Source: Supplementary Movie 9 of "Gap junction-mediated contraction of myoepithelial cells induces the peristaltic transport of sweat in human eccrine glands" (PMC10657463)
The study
The authors isolate eccrine sweat glands from human postoperative skin, keep them alive ex vivo, stain them with vital dyes and film them by 3D confocal microscopy, to ask what the gland's ducts and myoepithelial cells do under cholinergic stimulation.

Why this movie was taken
It is a low-magnification view of the coiled portion of a gland treated with 10 mM pilocarpine, a cholinergic agonist, in Krebs-Ringer solution. The dye is CellMask Deep Red (cell membranes). In the paper, secretory duct shows either concertina-like or thick-striped signals, excretory duct a cell-outline latticework, and blood vessels are also stained. Left: original image in grey. Right: colour overlay, starting image green and current image magenta; white means overlap, separate colours mean a mismatch in position or brightness. Clock in min:s, 01:14 to 51:48, about 74 s per frame. Pilocarpine was added 3 or 10 min into recordings; which applies here is not stated. No scale bar. The full description of this movie was unavailable; drug and stain are inferred from the text and figure.

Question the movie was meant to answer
Do parts of the coil move or change shape during the recording, and if so which, when and how?

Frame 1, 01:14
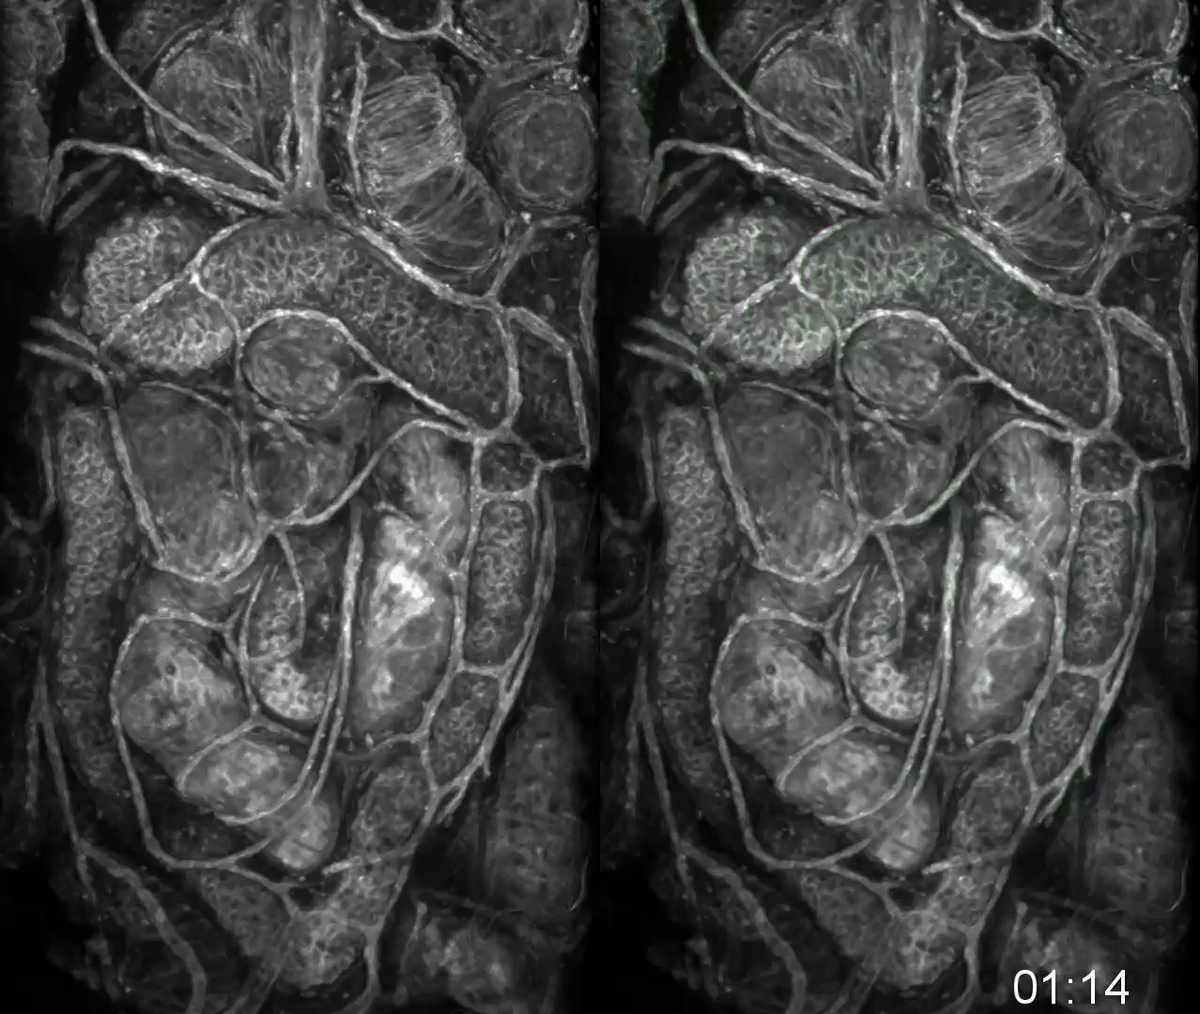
The sweat gland's coil has barely moved yet, and pilocarpine has probably not arrived, since the drug was added at 3 or 10 min in these recordings. Current and starting membranes almost coincide, with only slight mismatch over the arching duct.

Two kinds of tubule are folded together here. Secretory tubule, most recognisable beside the thick vessel trunk, carries stripes that run across it, fine and close in one stretch and thicker and sparser in the next. Myoepithelial cells are known to lie lengthwise along the secretory tubule, while nerve fibres wrap round it [PMC5479532], so these crosswise stripes are more likely folds of the wall or nerve wraps than the myoepithelial cells themselves. Excretory duct shows a latticework of cell outlines, in the broad arch and in the slimmer tubes flanking the coil. Branching blood vessels lace over both. Several rounded loops in the centre lack a clear pattern, so their identity is uncertain. One is patchily very bright, which could mean denser membrane or uneven dye uptake, and does not by itself indicate activity.

In living skin, sympathetic nerves release acetylcholine onto muscarinic receptors. Calcium rises, secretory cells move chloride, sodium and water into the lumen, and myoepithelial cells can contract. The duct then reabsorbs salt as sweat flows outward. Pilocarpine stands in for the nerve signal, bypassing it. The test is whether myoepithelium squeezes the secretory tubule, whether the duct itself moves, or whether neighbours and vessels are merely dragged along. A membrane dye reports shape, not calcium or secretion.

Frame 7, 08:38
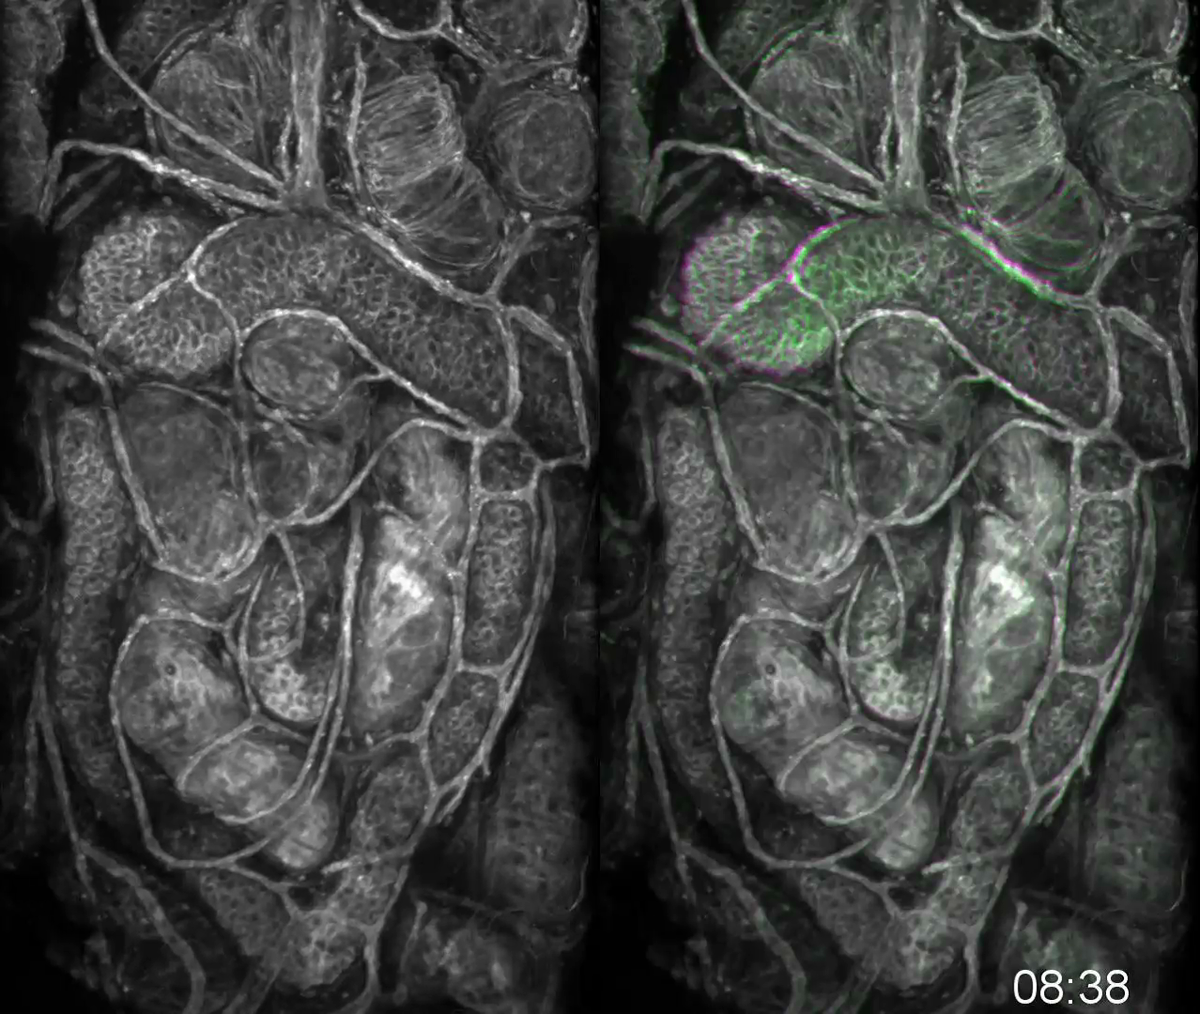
The striped secretory tubule beside the vessel trunk is beginning to shorten. In the stretch with thick, sparse stripes, on the arch's far side, the stripes draw together from about 5 min and the wall marks there are already 3 to 4% closer by 08:38, while the finely striped stretch next to it keeps its spacing. A local shortening that bunches crosswise folds is what lengthwise myoepithelial cells should produce, so this is probably an early contraction. A start near 5 min would fit pilocarpine added at 3 min, but the addition time is not known here.

The broad excretory duct is slowly bulging too. Its rounded end and the vessels over its outer edge have advanced slightly, and cells in its middle have moved apart by a few per cent. The lattice persists but has dimmed along the arch's middle and its lower rounded limb, whereas the arch's far limb keeps its brightness. Such local fading fits stretched membranes or a change in depth better than general bleaching.

The arch's drift was under way from the first minutes, before the earliest stated drug addition, so pilocarpine cannot be assumed to have started it. Fluid filling the lumen, epithelial swelling or mechanical settling after isolation could each explain it. The flanking ducts and most central loops are still in place.

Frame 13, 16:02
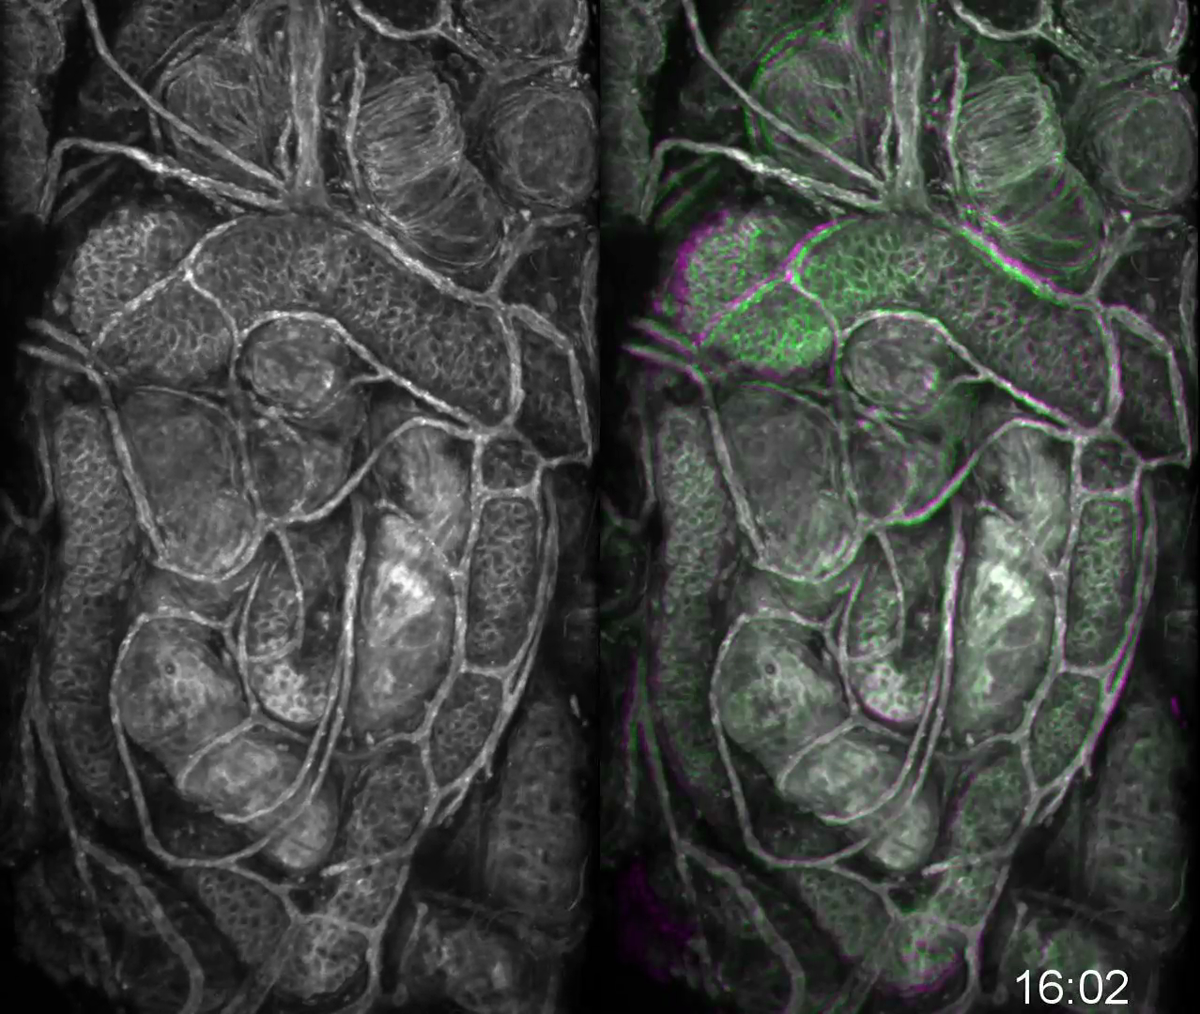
The secretory coil contracts, abruptly for this slow preparation, and the excretory ducts then begin to widen. Between 09:52 and 11:06 the secretory tubule beside the vessel trunk, on the arch's rounded-end side, pulls its outer margin inward, and its visible surface is about 10% smaller by 14 to 16 min. In the same interval the rounded loops inside and below the arch shrink by a few per cent and drag the bordering vessels with them. The thick-striped stretch on the arch's far side finishes shortening, with its stripes 4 to 7% closer together, and holds there. Loops that shrink in step with striped tubule are probably secretory themselves.

Simultaneous shortening in separate loops fits myoepithelial contraction better than pushing by neighbours. The sudden step just after 10 min would suit pilocarpine arriving then, though striped tubule had already begun to shorten earlier. Adding fluid could jolt the tissue, but a jolt alone would not make loops shrink and stay smaller for minutes.

From about 12 min the arch's rounded end, both flanking ducts and the duct at the coil's far end start to enlarge, their lattices continuous. By 16:02 the visible surfaces of the flanking ducts and the arch's rounded end have grown by roughly 10%. Duct widening within minutes of secretory shortening suggests that the secretory coil expels fluid into the duct, although the dye does not show fluid.

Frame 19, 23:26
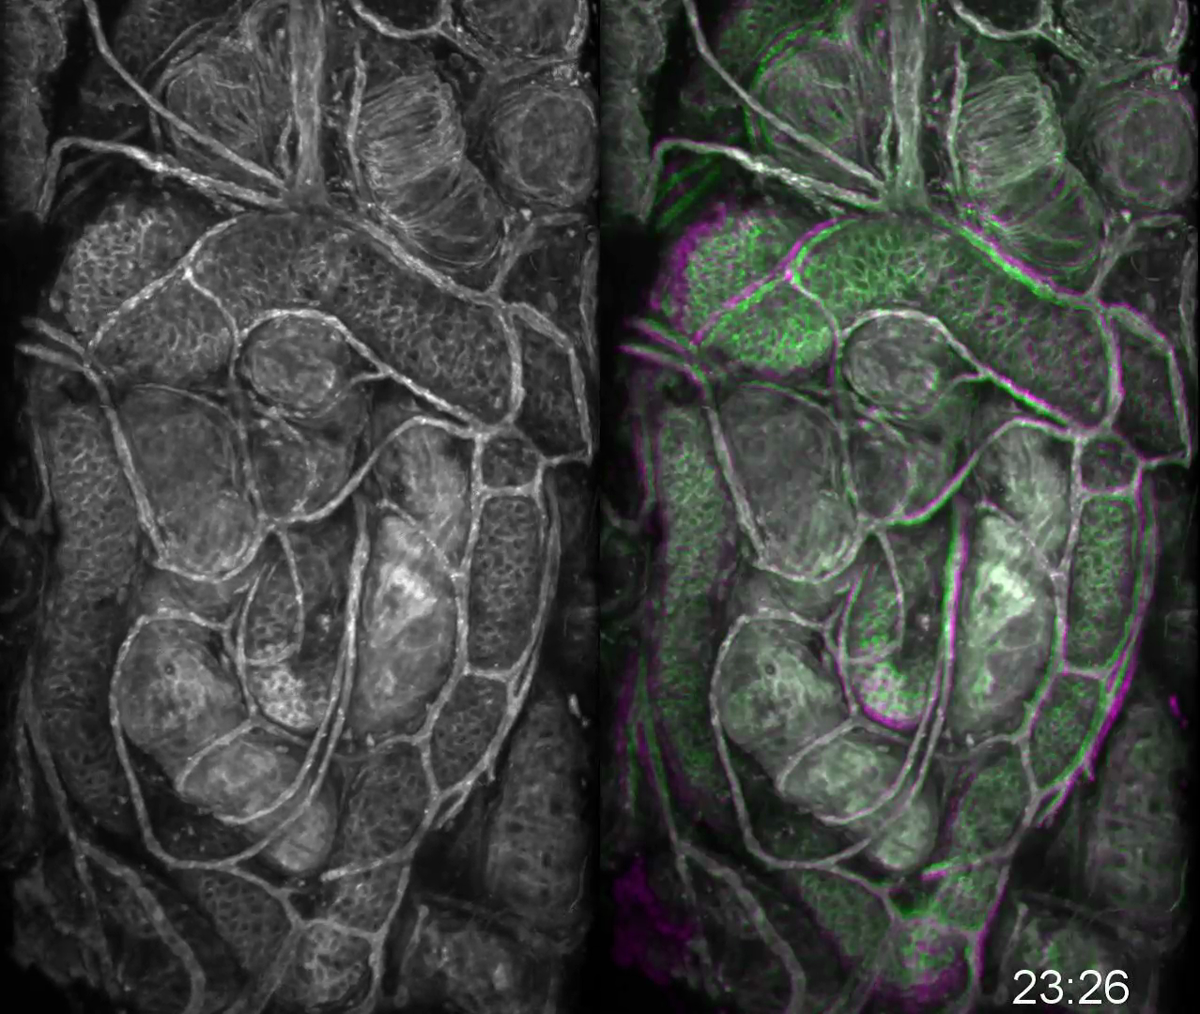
The excretory duct swells along several separate stretches while part of the secretory coil relaxes. Both flanking ducts, the duct at the coil's far end and the small latticed U-bend in the centre all enlarge. The flanking duct below the arch's rounded end gains fastest, its visible surface now about a fifth larger than at the start. The U-bend's curved end pushes on steadily and the vessel beside it bows away. The arch's rounded end also keeps growing, to roughly 17% above its starting area.

These segments move in different directions, and cells within them spread apart, so the duct wall is stretching and not merely being carried. That argues against whole-sample drift and weakens mechanical spreading of the coil as a full explanation. Luminal fluid is the simplest source, with epithelial swelling as an alternative. The flanking lattices dim as they enlarge, which fits a stretched wall, while the arch's far limb neither enlarges nor dims.

The rounded loops inside and below the arch, which shrank at 11 min, now recover more than half of their lost size. The tubule beside the vessel trunk stays drawn in and the thick stripes stay bunched. Myoepithelial tone may therefore be relaxing in some segments and persisting in others, or the central loops may be refilling with secretion.

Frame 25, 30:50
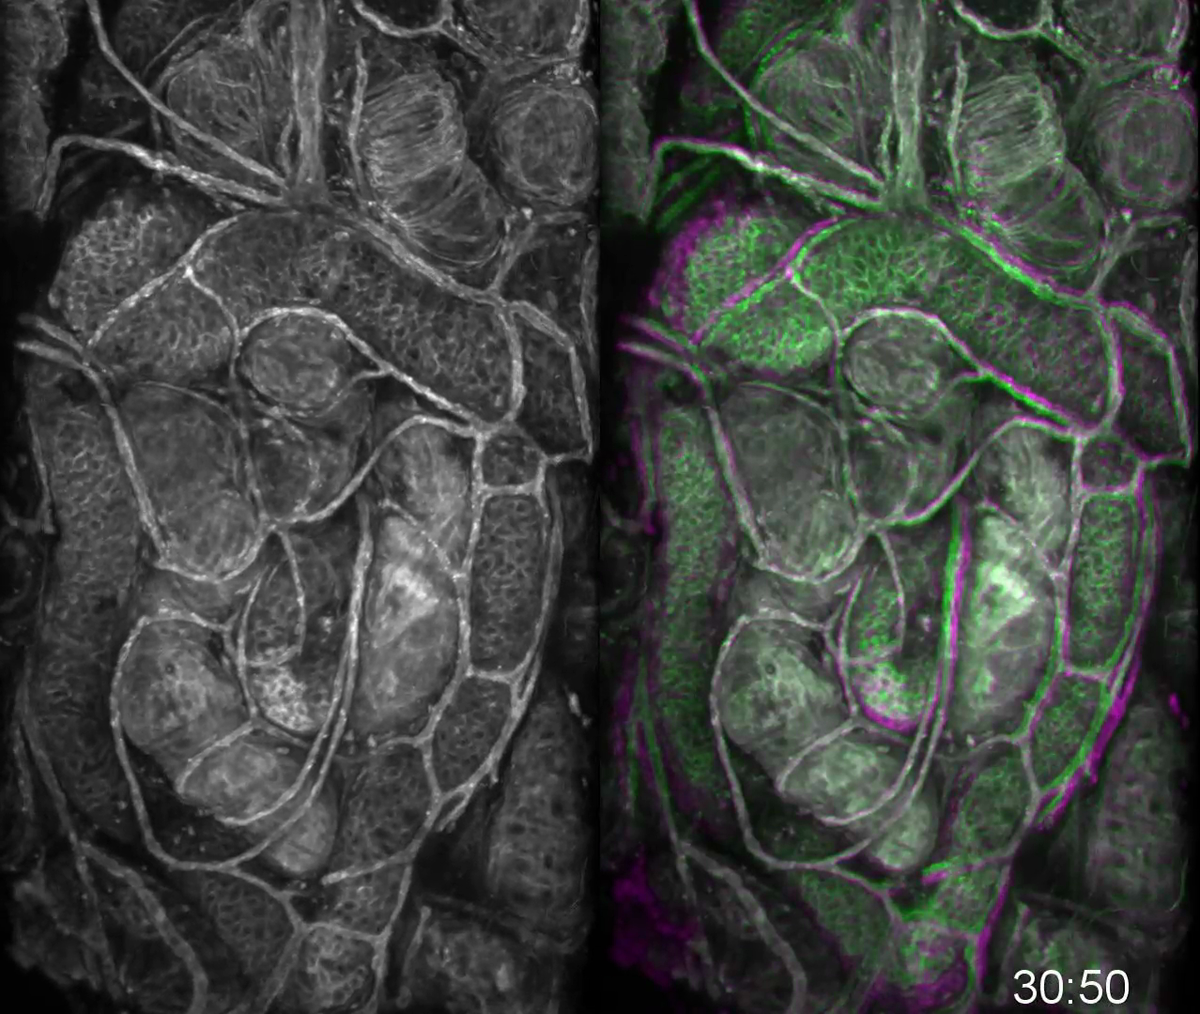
The excretory duct keeps expanding, and only some of its stretches are slowing. The flanking duct below the arch's rounded end gains less than before, though its outer margin and bordering vessel still move outward and its visible surface is now nearly 30% larger than at the start. The opposite flank also slows a little. The small central U-bend, the duct at the coil's far end and the arch's rounded end advance at close to their previous pace. The lattice remains continuous throughout, with no visible recoil or pulsing of the duct.

Stretches that slow at different times would fit duct segments filling until wall tension and surrounding tissue resist them, with compliance varying along the duct, though this is a guess. A duct whose surface patches grow in both length and width is being distended, which outward sliding of an unchanged tube would not produce.

The rounded loops inside and below the arch have returned to about their starting size, so their shrinkage lasted some 15 to 20 min. The secretory tubule beside the vessel trunk keeps its drawn-in margin, and the thick-striped stretch remains 4 to 6% shorter than at the start. That would fit a maintained myoepithelial contraction there, or a tubule that emptied and did not refill.

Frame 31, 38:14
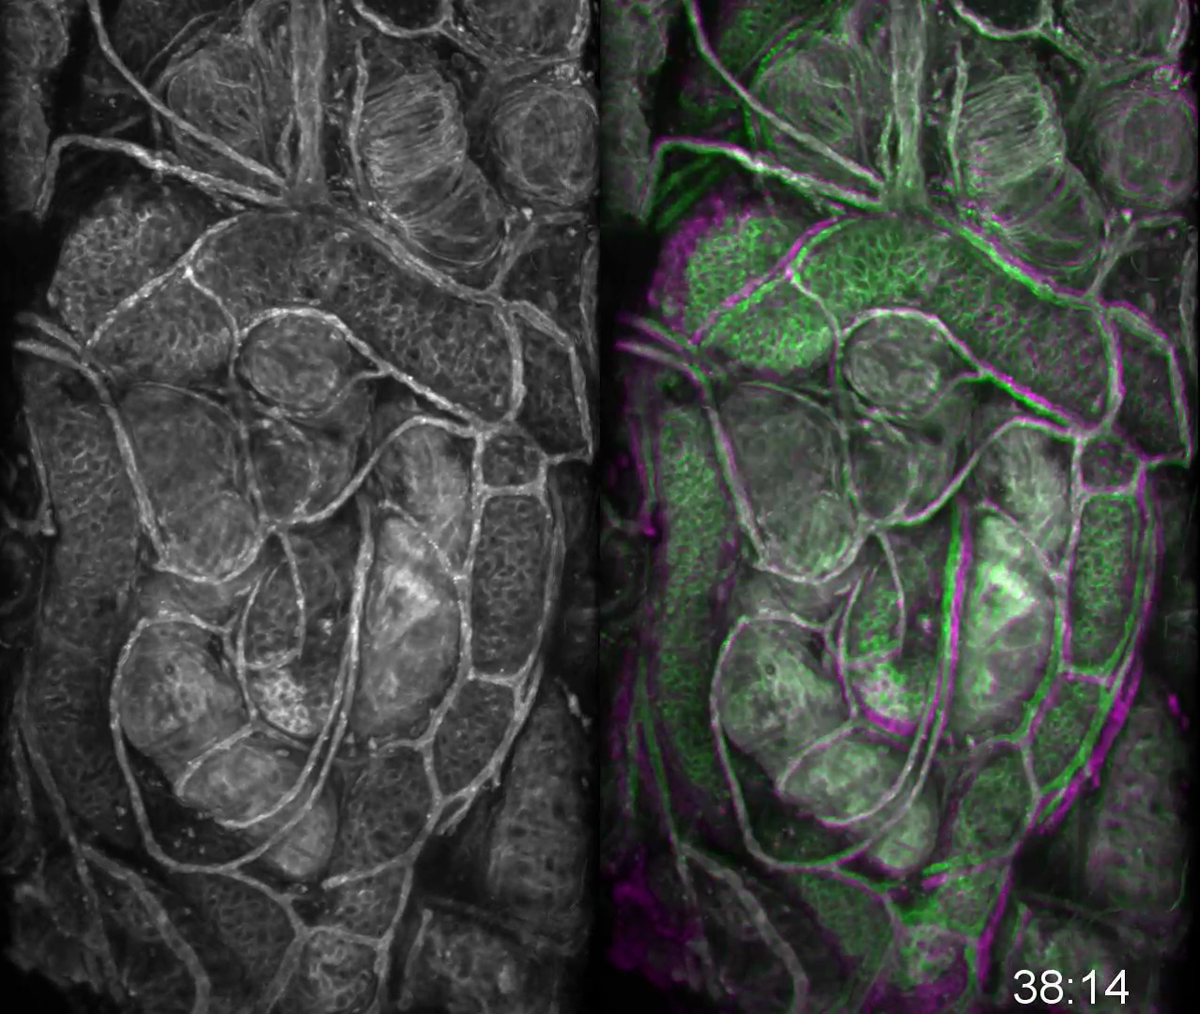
The excretory duct is still expanding, more slowly than before but without levelling off. The central U-bend moves its curved end a little further, the duct at the coil's far end continues outward with its vessels, and the arch's rounded end gains again, so its visible surface is now nearly 30% larger than at the start. The flanking ducts have grown by about a fifth on one side and a third on the other. The flank below the arch's rounded end, which led early, is the one that has slowed most. Lattices stay unbroken.

A duct that enlarges ever more slowly would fit continued inflow against a wall, neighbours and vessels that resist increasingly. It would also fit an inflow that is itself declining. Passive spreading could slow in the same way, but it would not readily pull cells apart within one duct segment while the arch's far limb stays unchanged.

The secretory tubules hold still in this interval. The tubule beside the vessel trunk remains drawn in, the thick stripes keep their closer spacing, and the recovered central loops stay near their starting size. In other work, cholinergic agonists contracted isolated sweat tubules through their myoepithelium, and a steady contraction established earlier would look like this.

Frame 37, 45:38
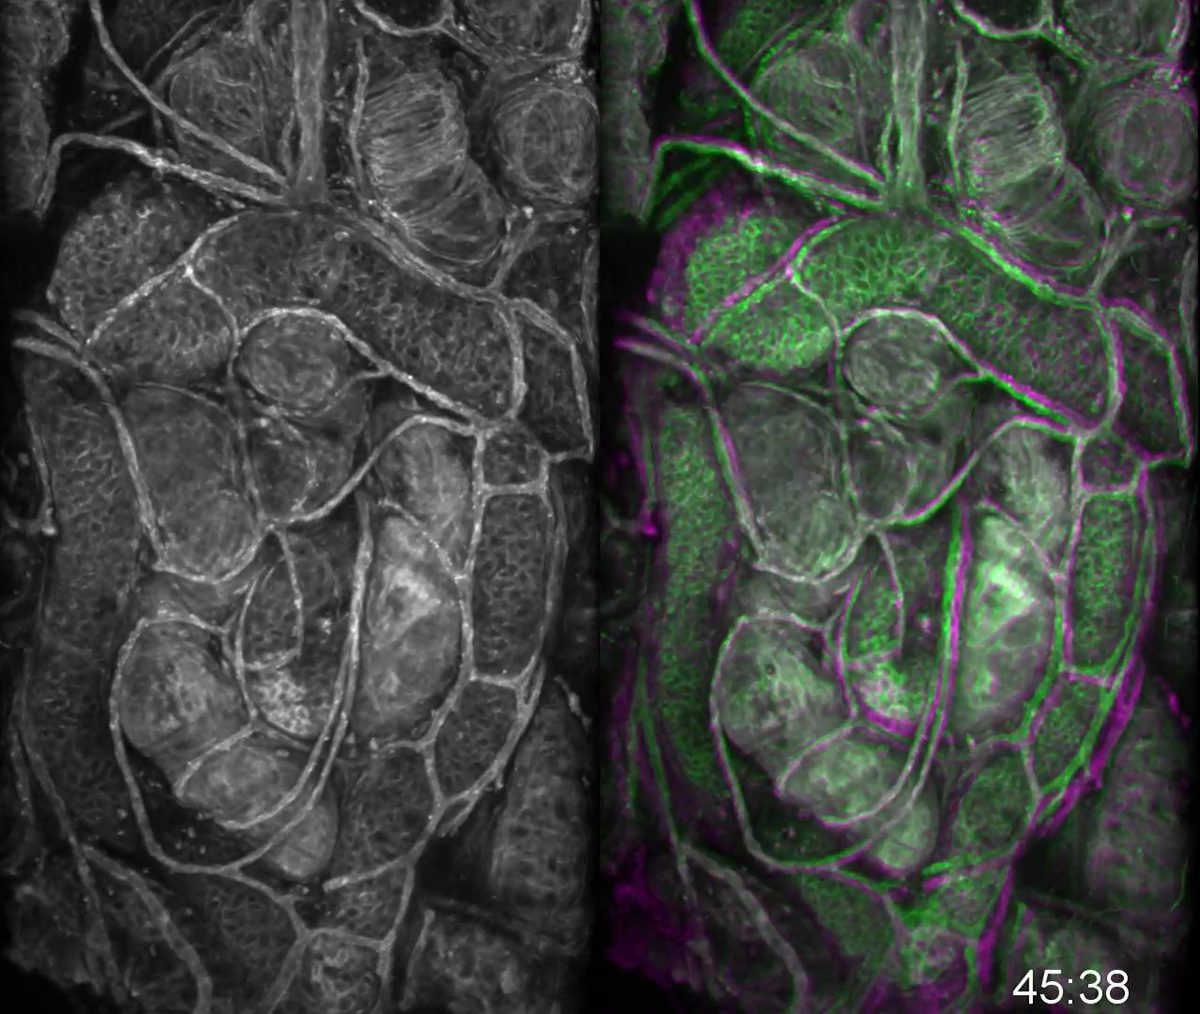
Part of the secretory coil shrinks for a second time. From about 41 min the large loop below the arch's rounded end narrows again, losing roughly 4% of its visible area by 45:38, and the loop inside the arch dips slightly and partly returns. These are the loops that shrank at 11 min and then recovered. The second shrinkage takes several minutes where the first came as a step, so it may be a renewed, weaker myoepithelial contraction, or emptying, or slight rotation of the loop. The tubule beside the vessel trunk simply stays drawn in, with the thick stripes still closely spaced.

The excretory duct continues to creep outward. The arch's rounded end is now about a third larger in visible area than at the start, and the U-bend, the flank on the arch's far side and the coil's far end all gain a little more. The flank below the arch's rounded end has almost stopped.

Such persistence makes a brief pulse of swelling that promptly empties unlikely. Pilocarpine, unlike acetylcholine, is not broken down by acetylcholinesterase, so if it remains in the bath, muscarinic drive could be sustained and secretion could keep filling the duct, although receptors may desensitise. Fluid trapped by a blocked or cut outlet would also keep the duct distended. Without a visible washout or reversal, these cannot be separated.

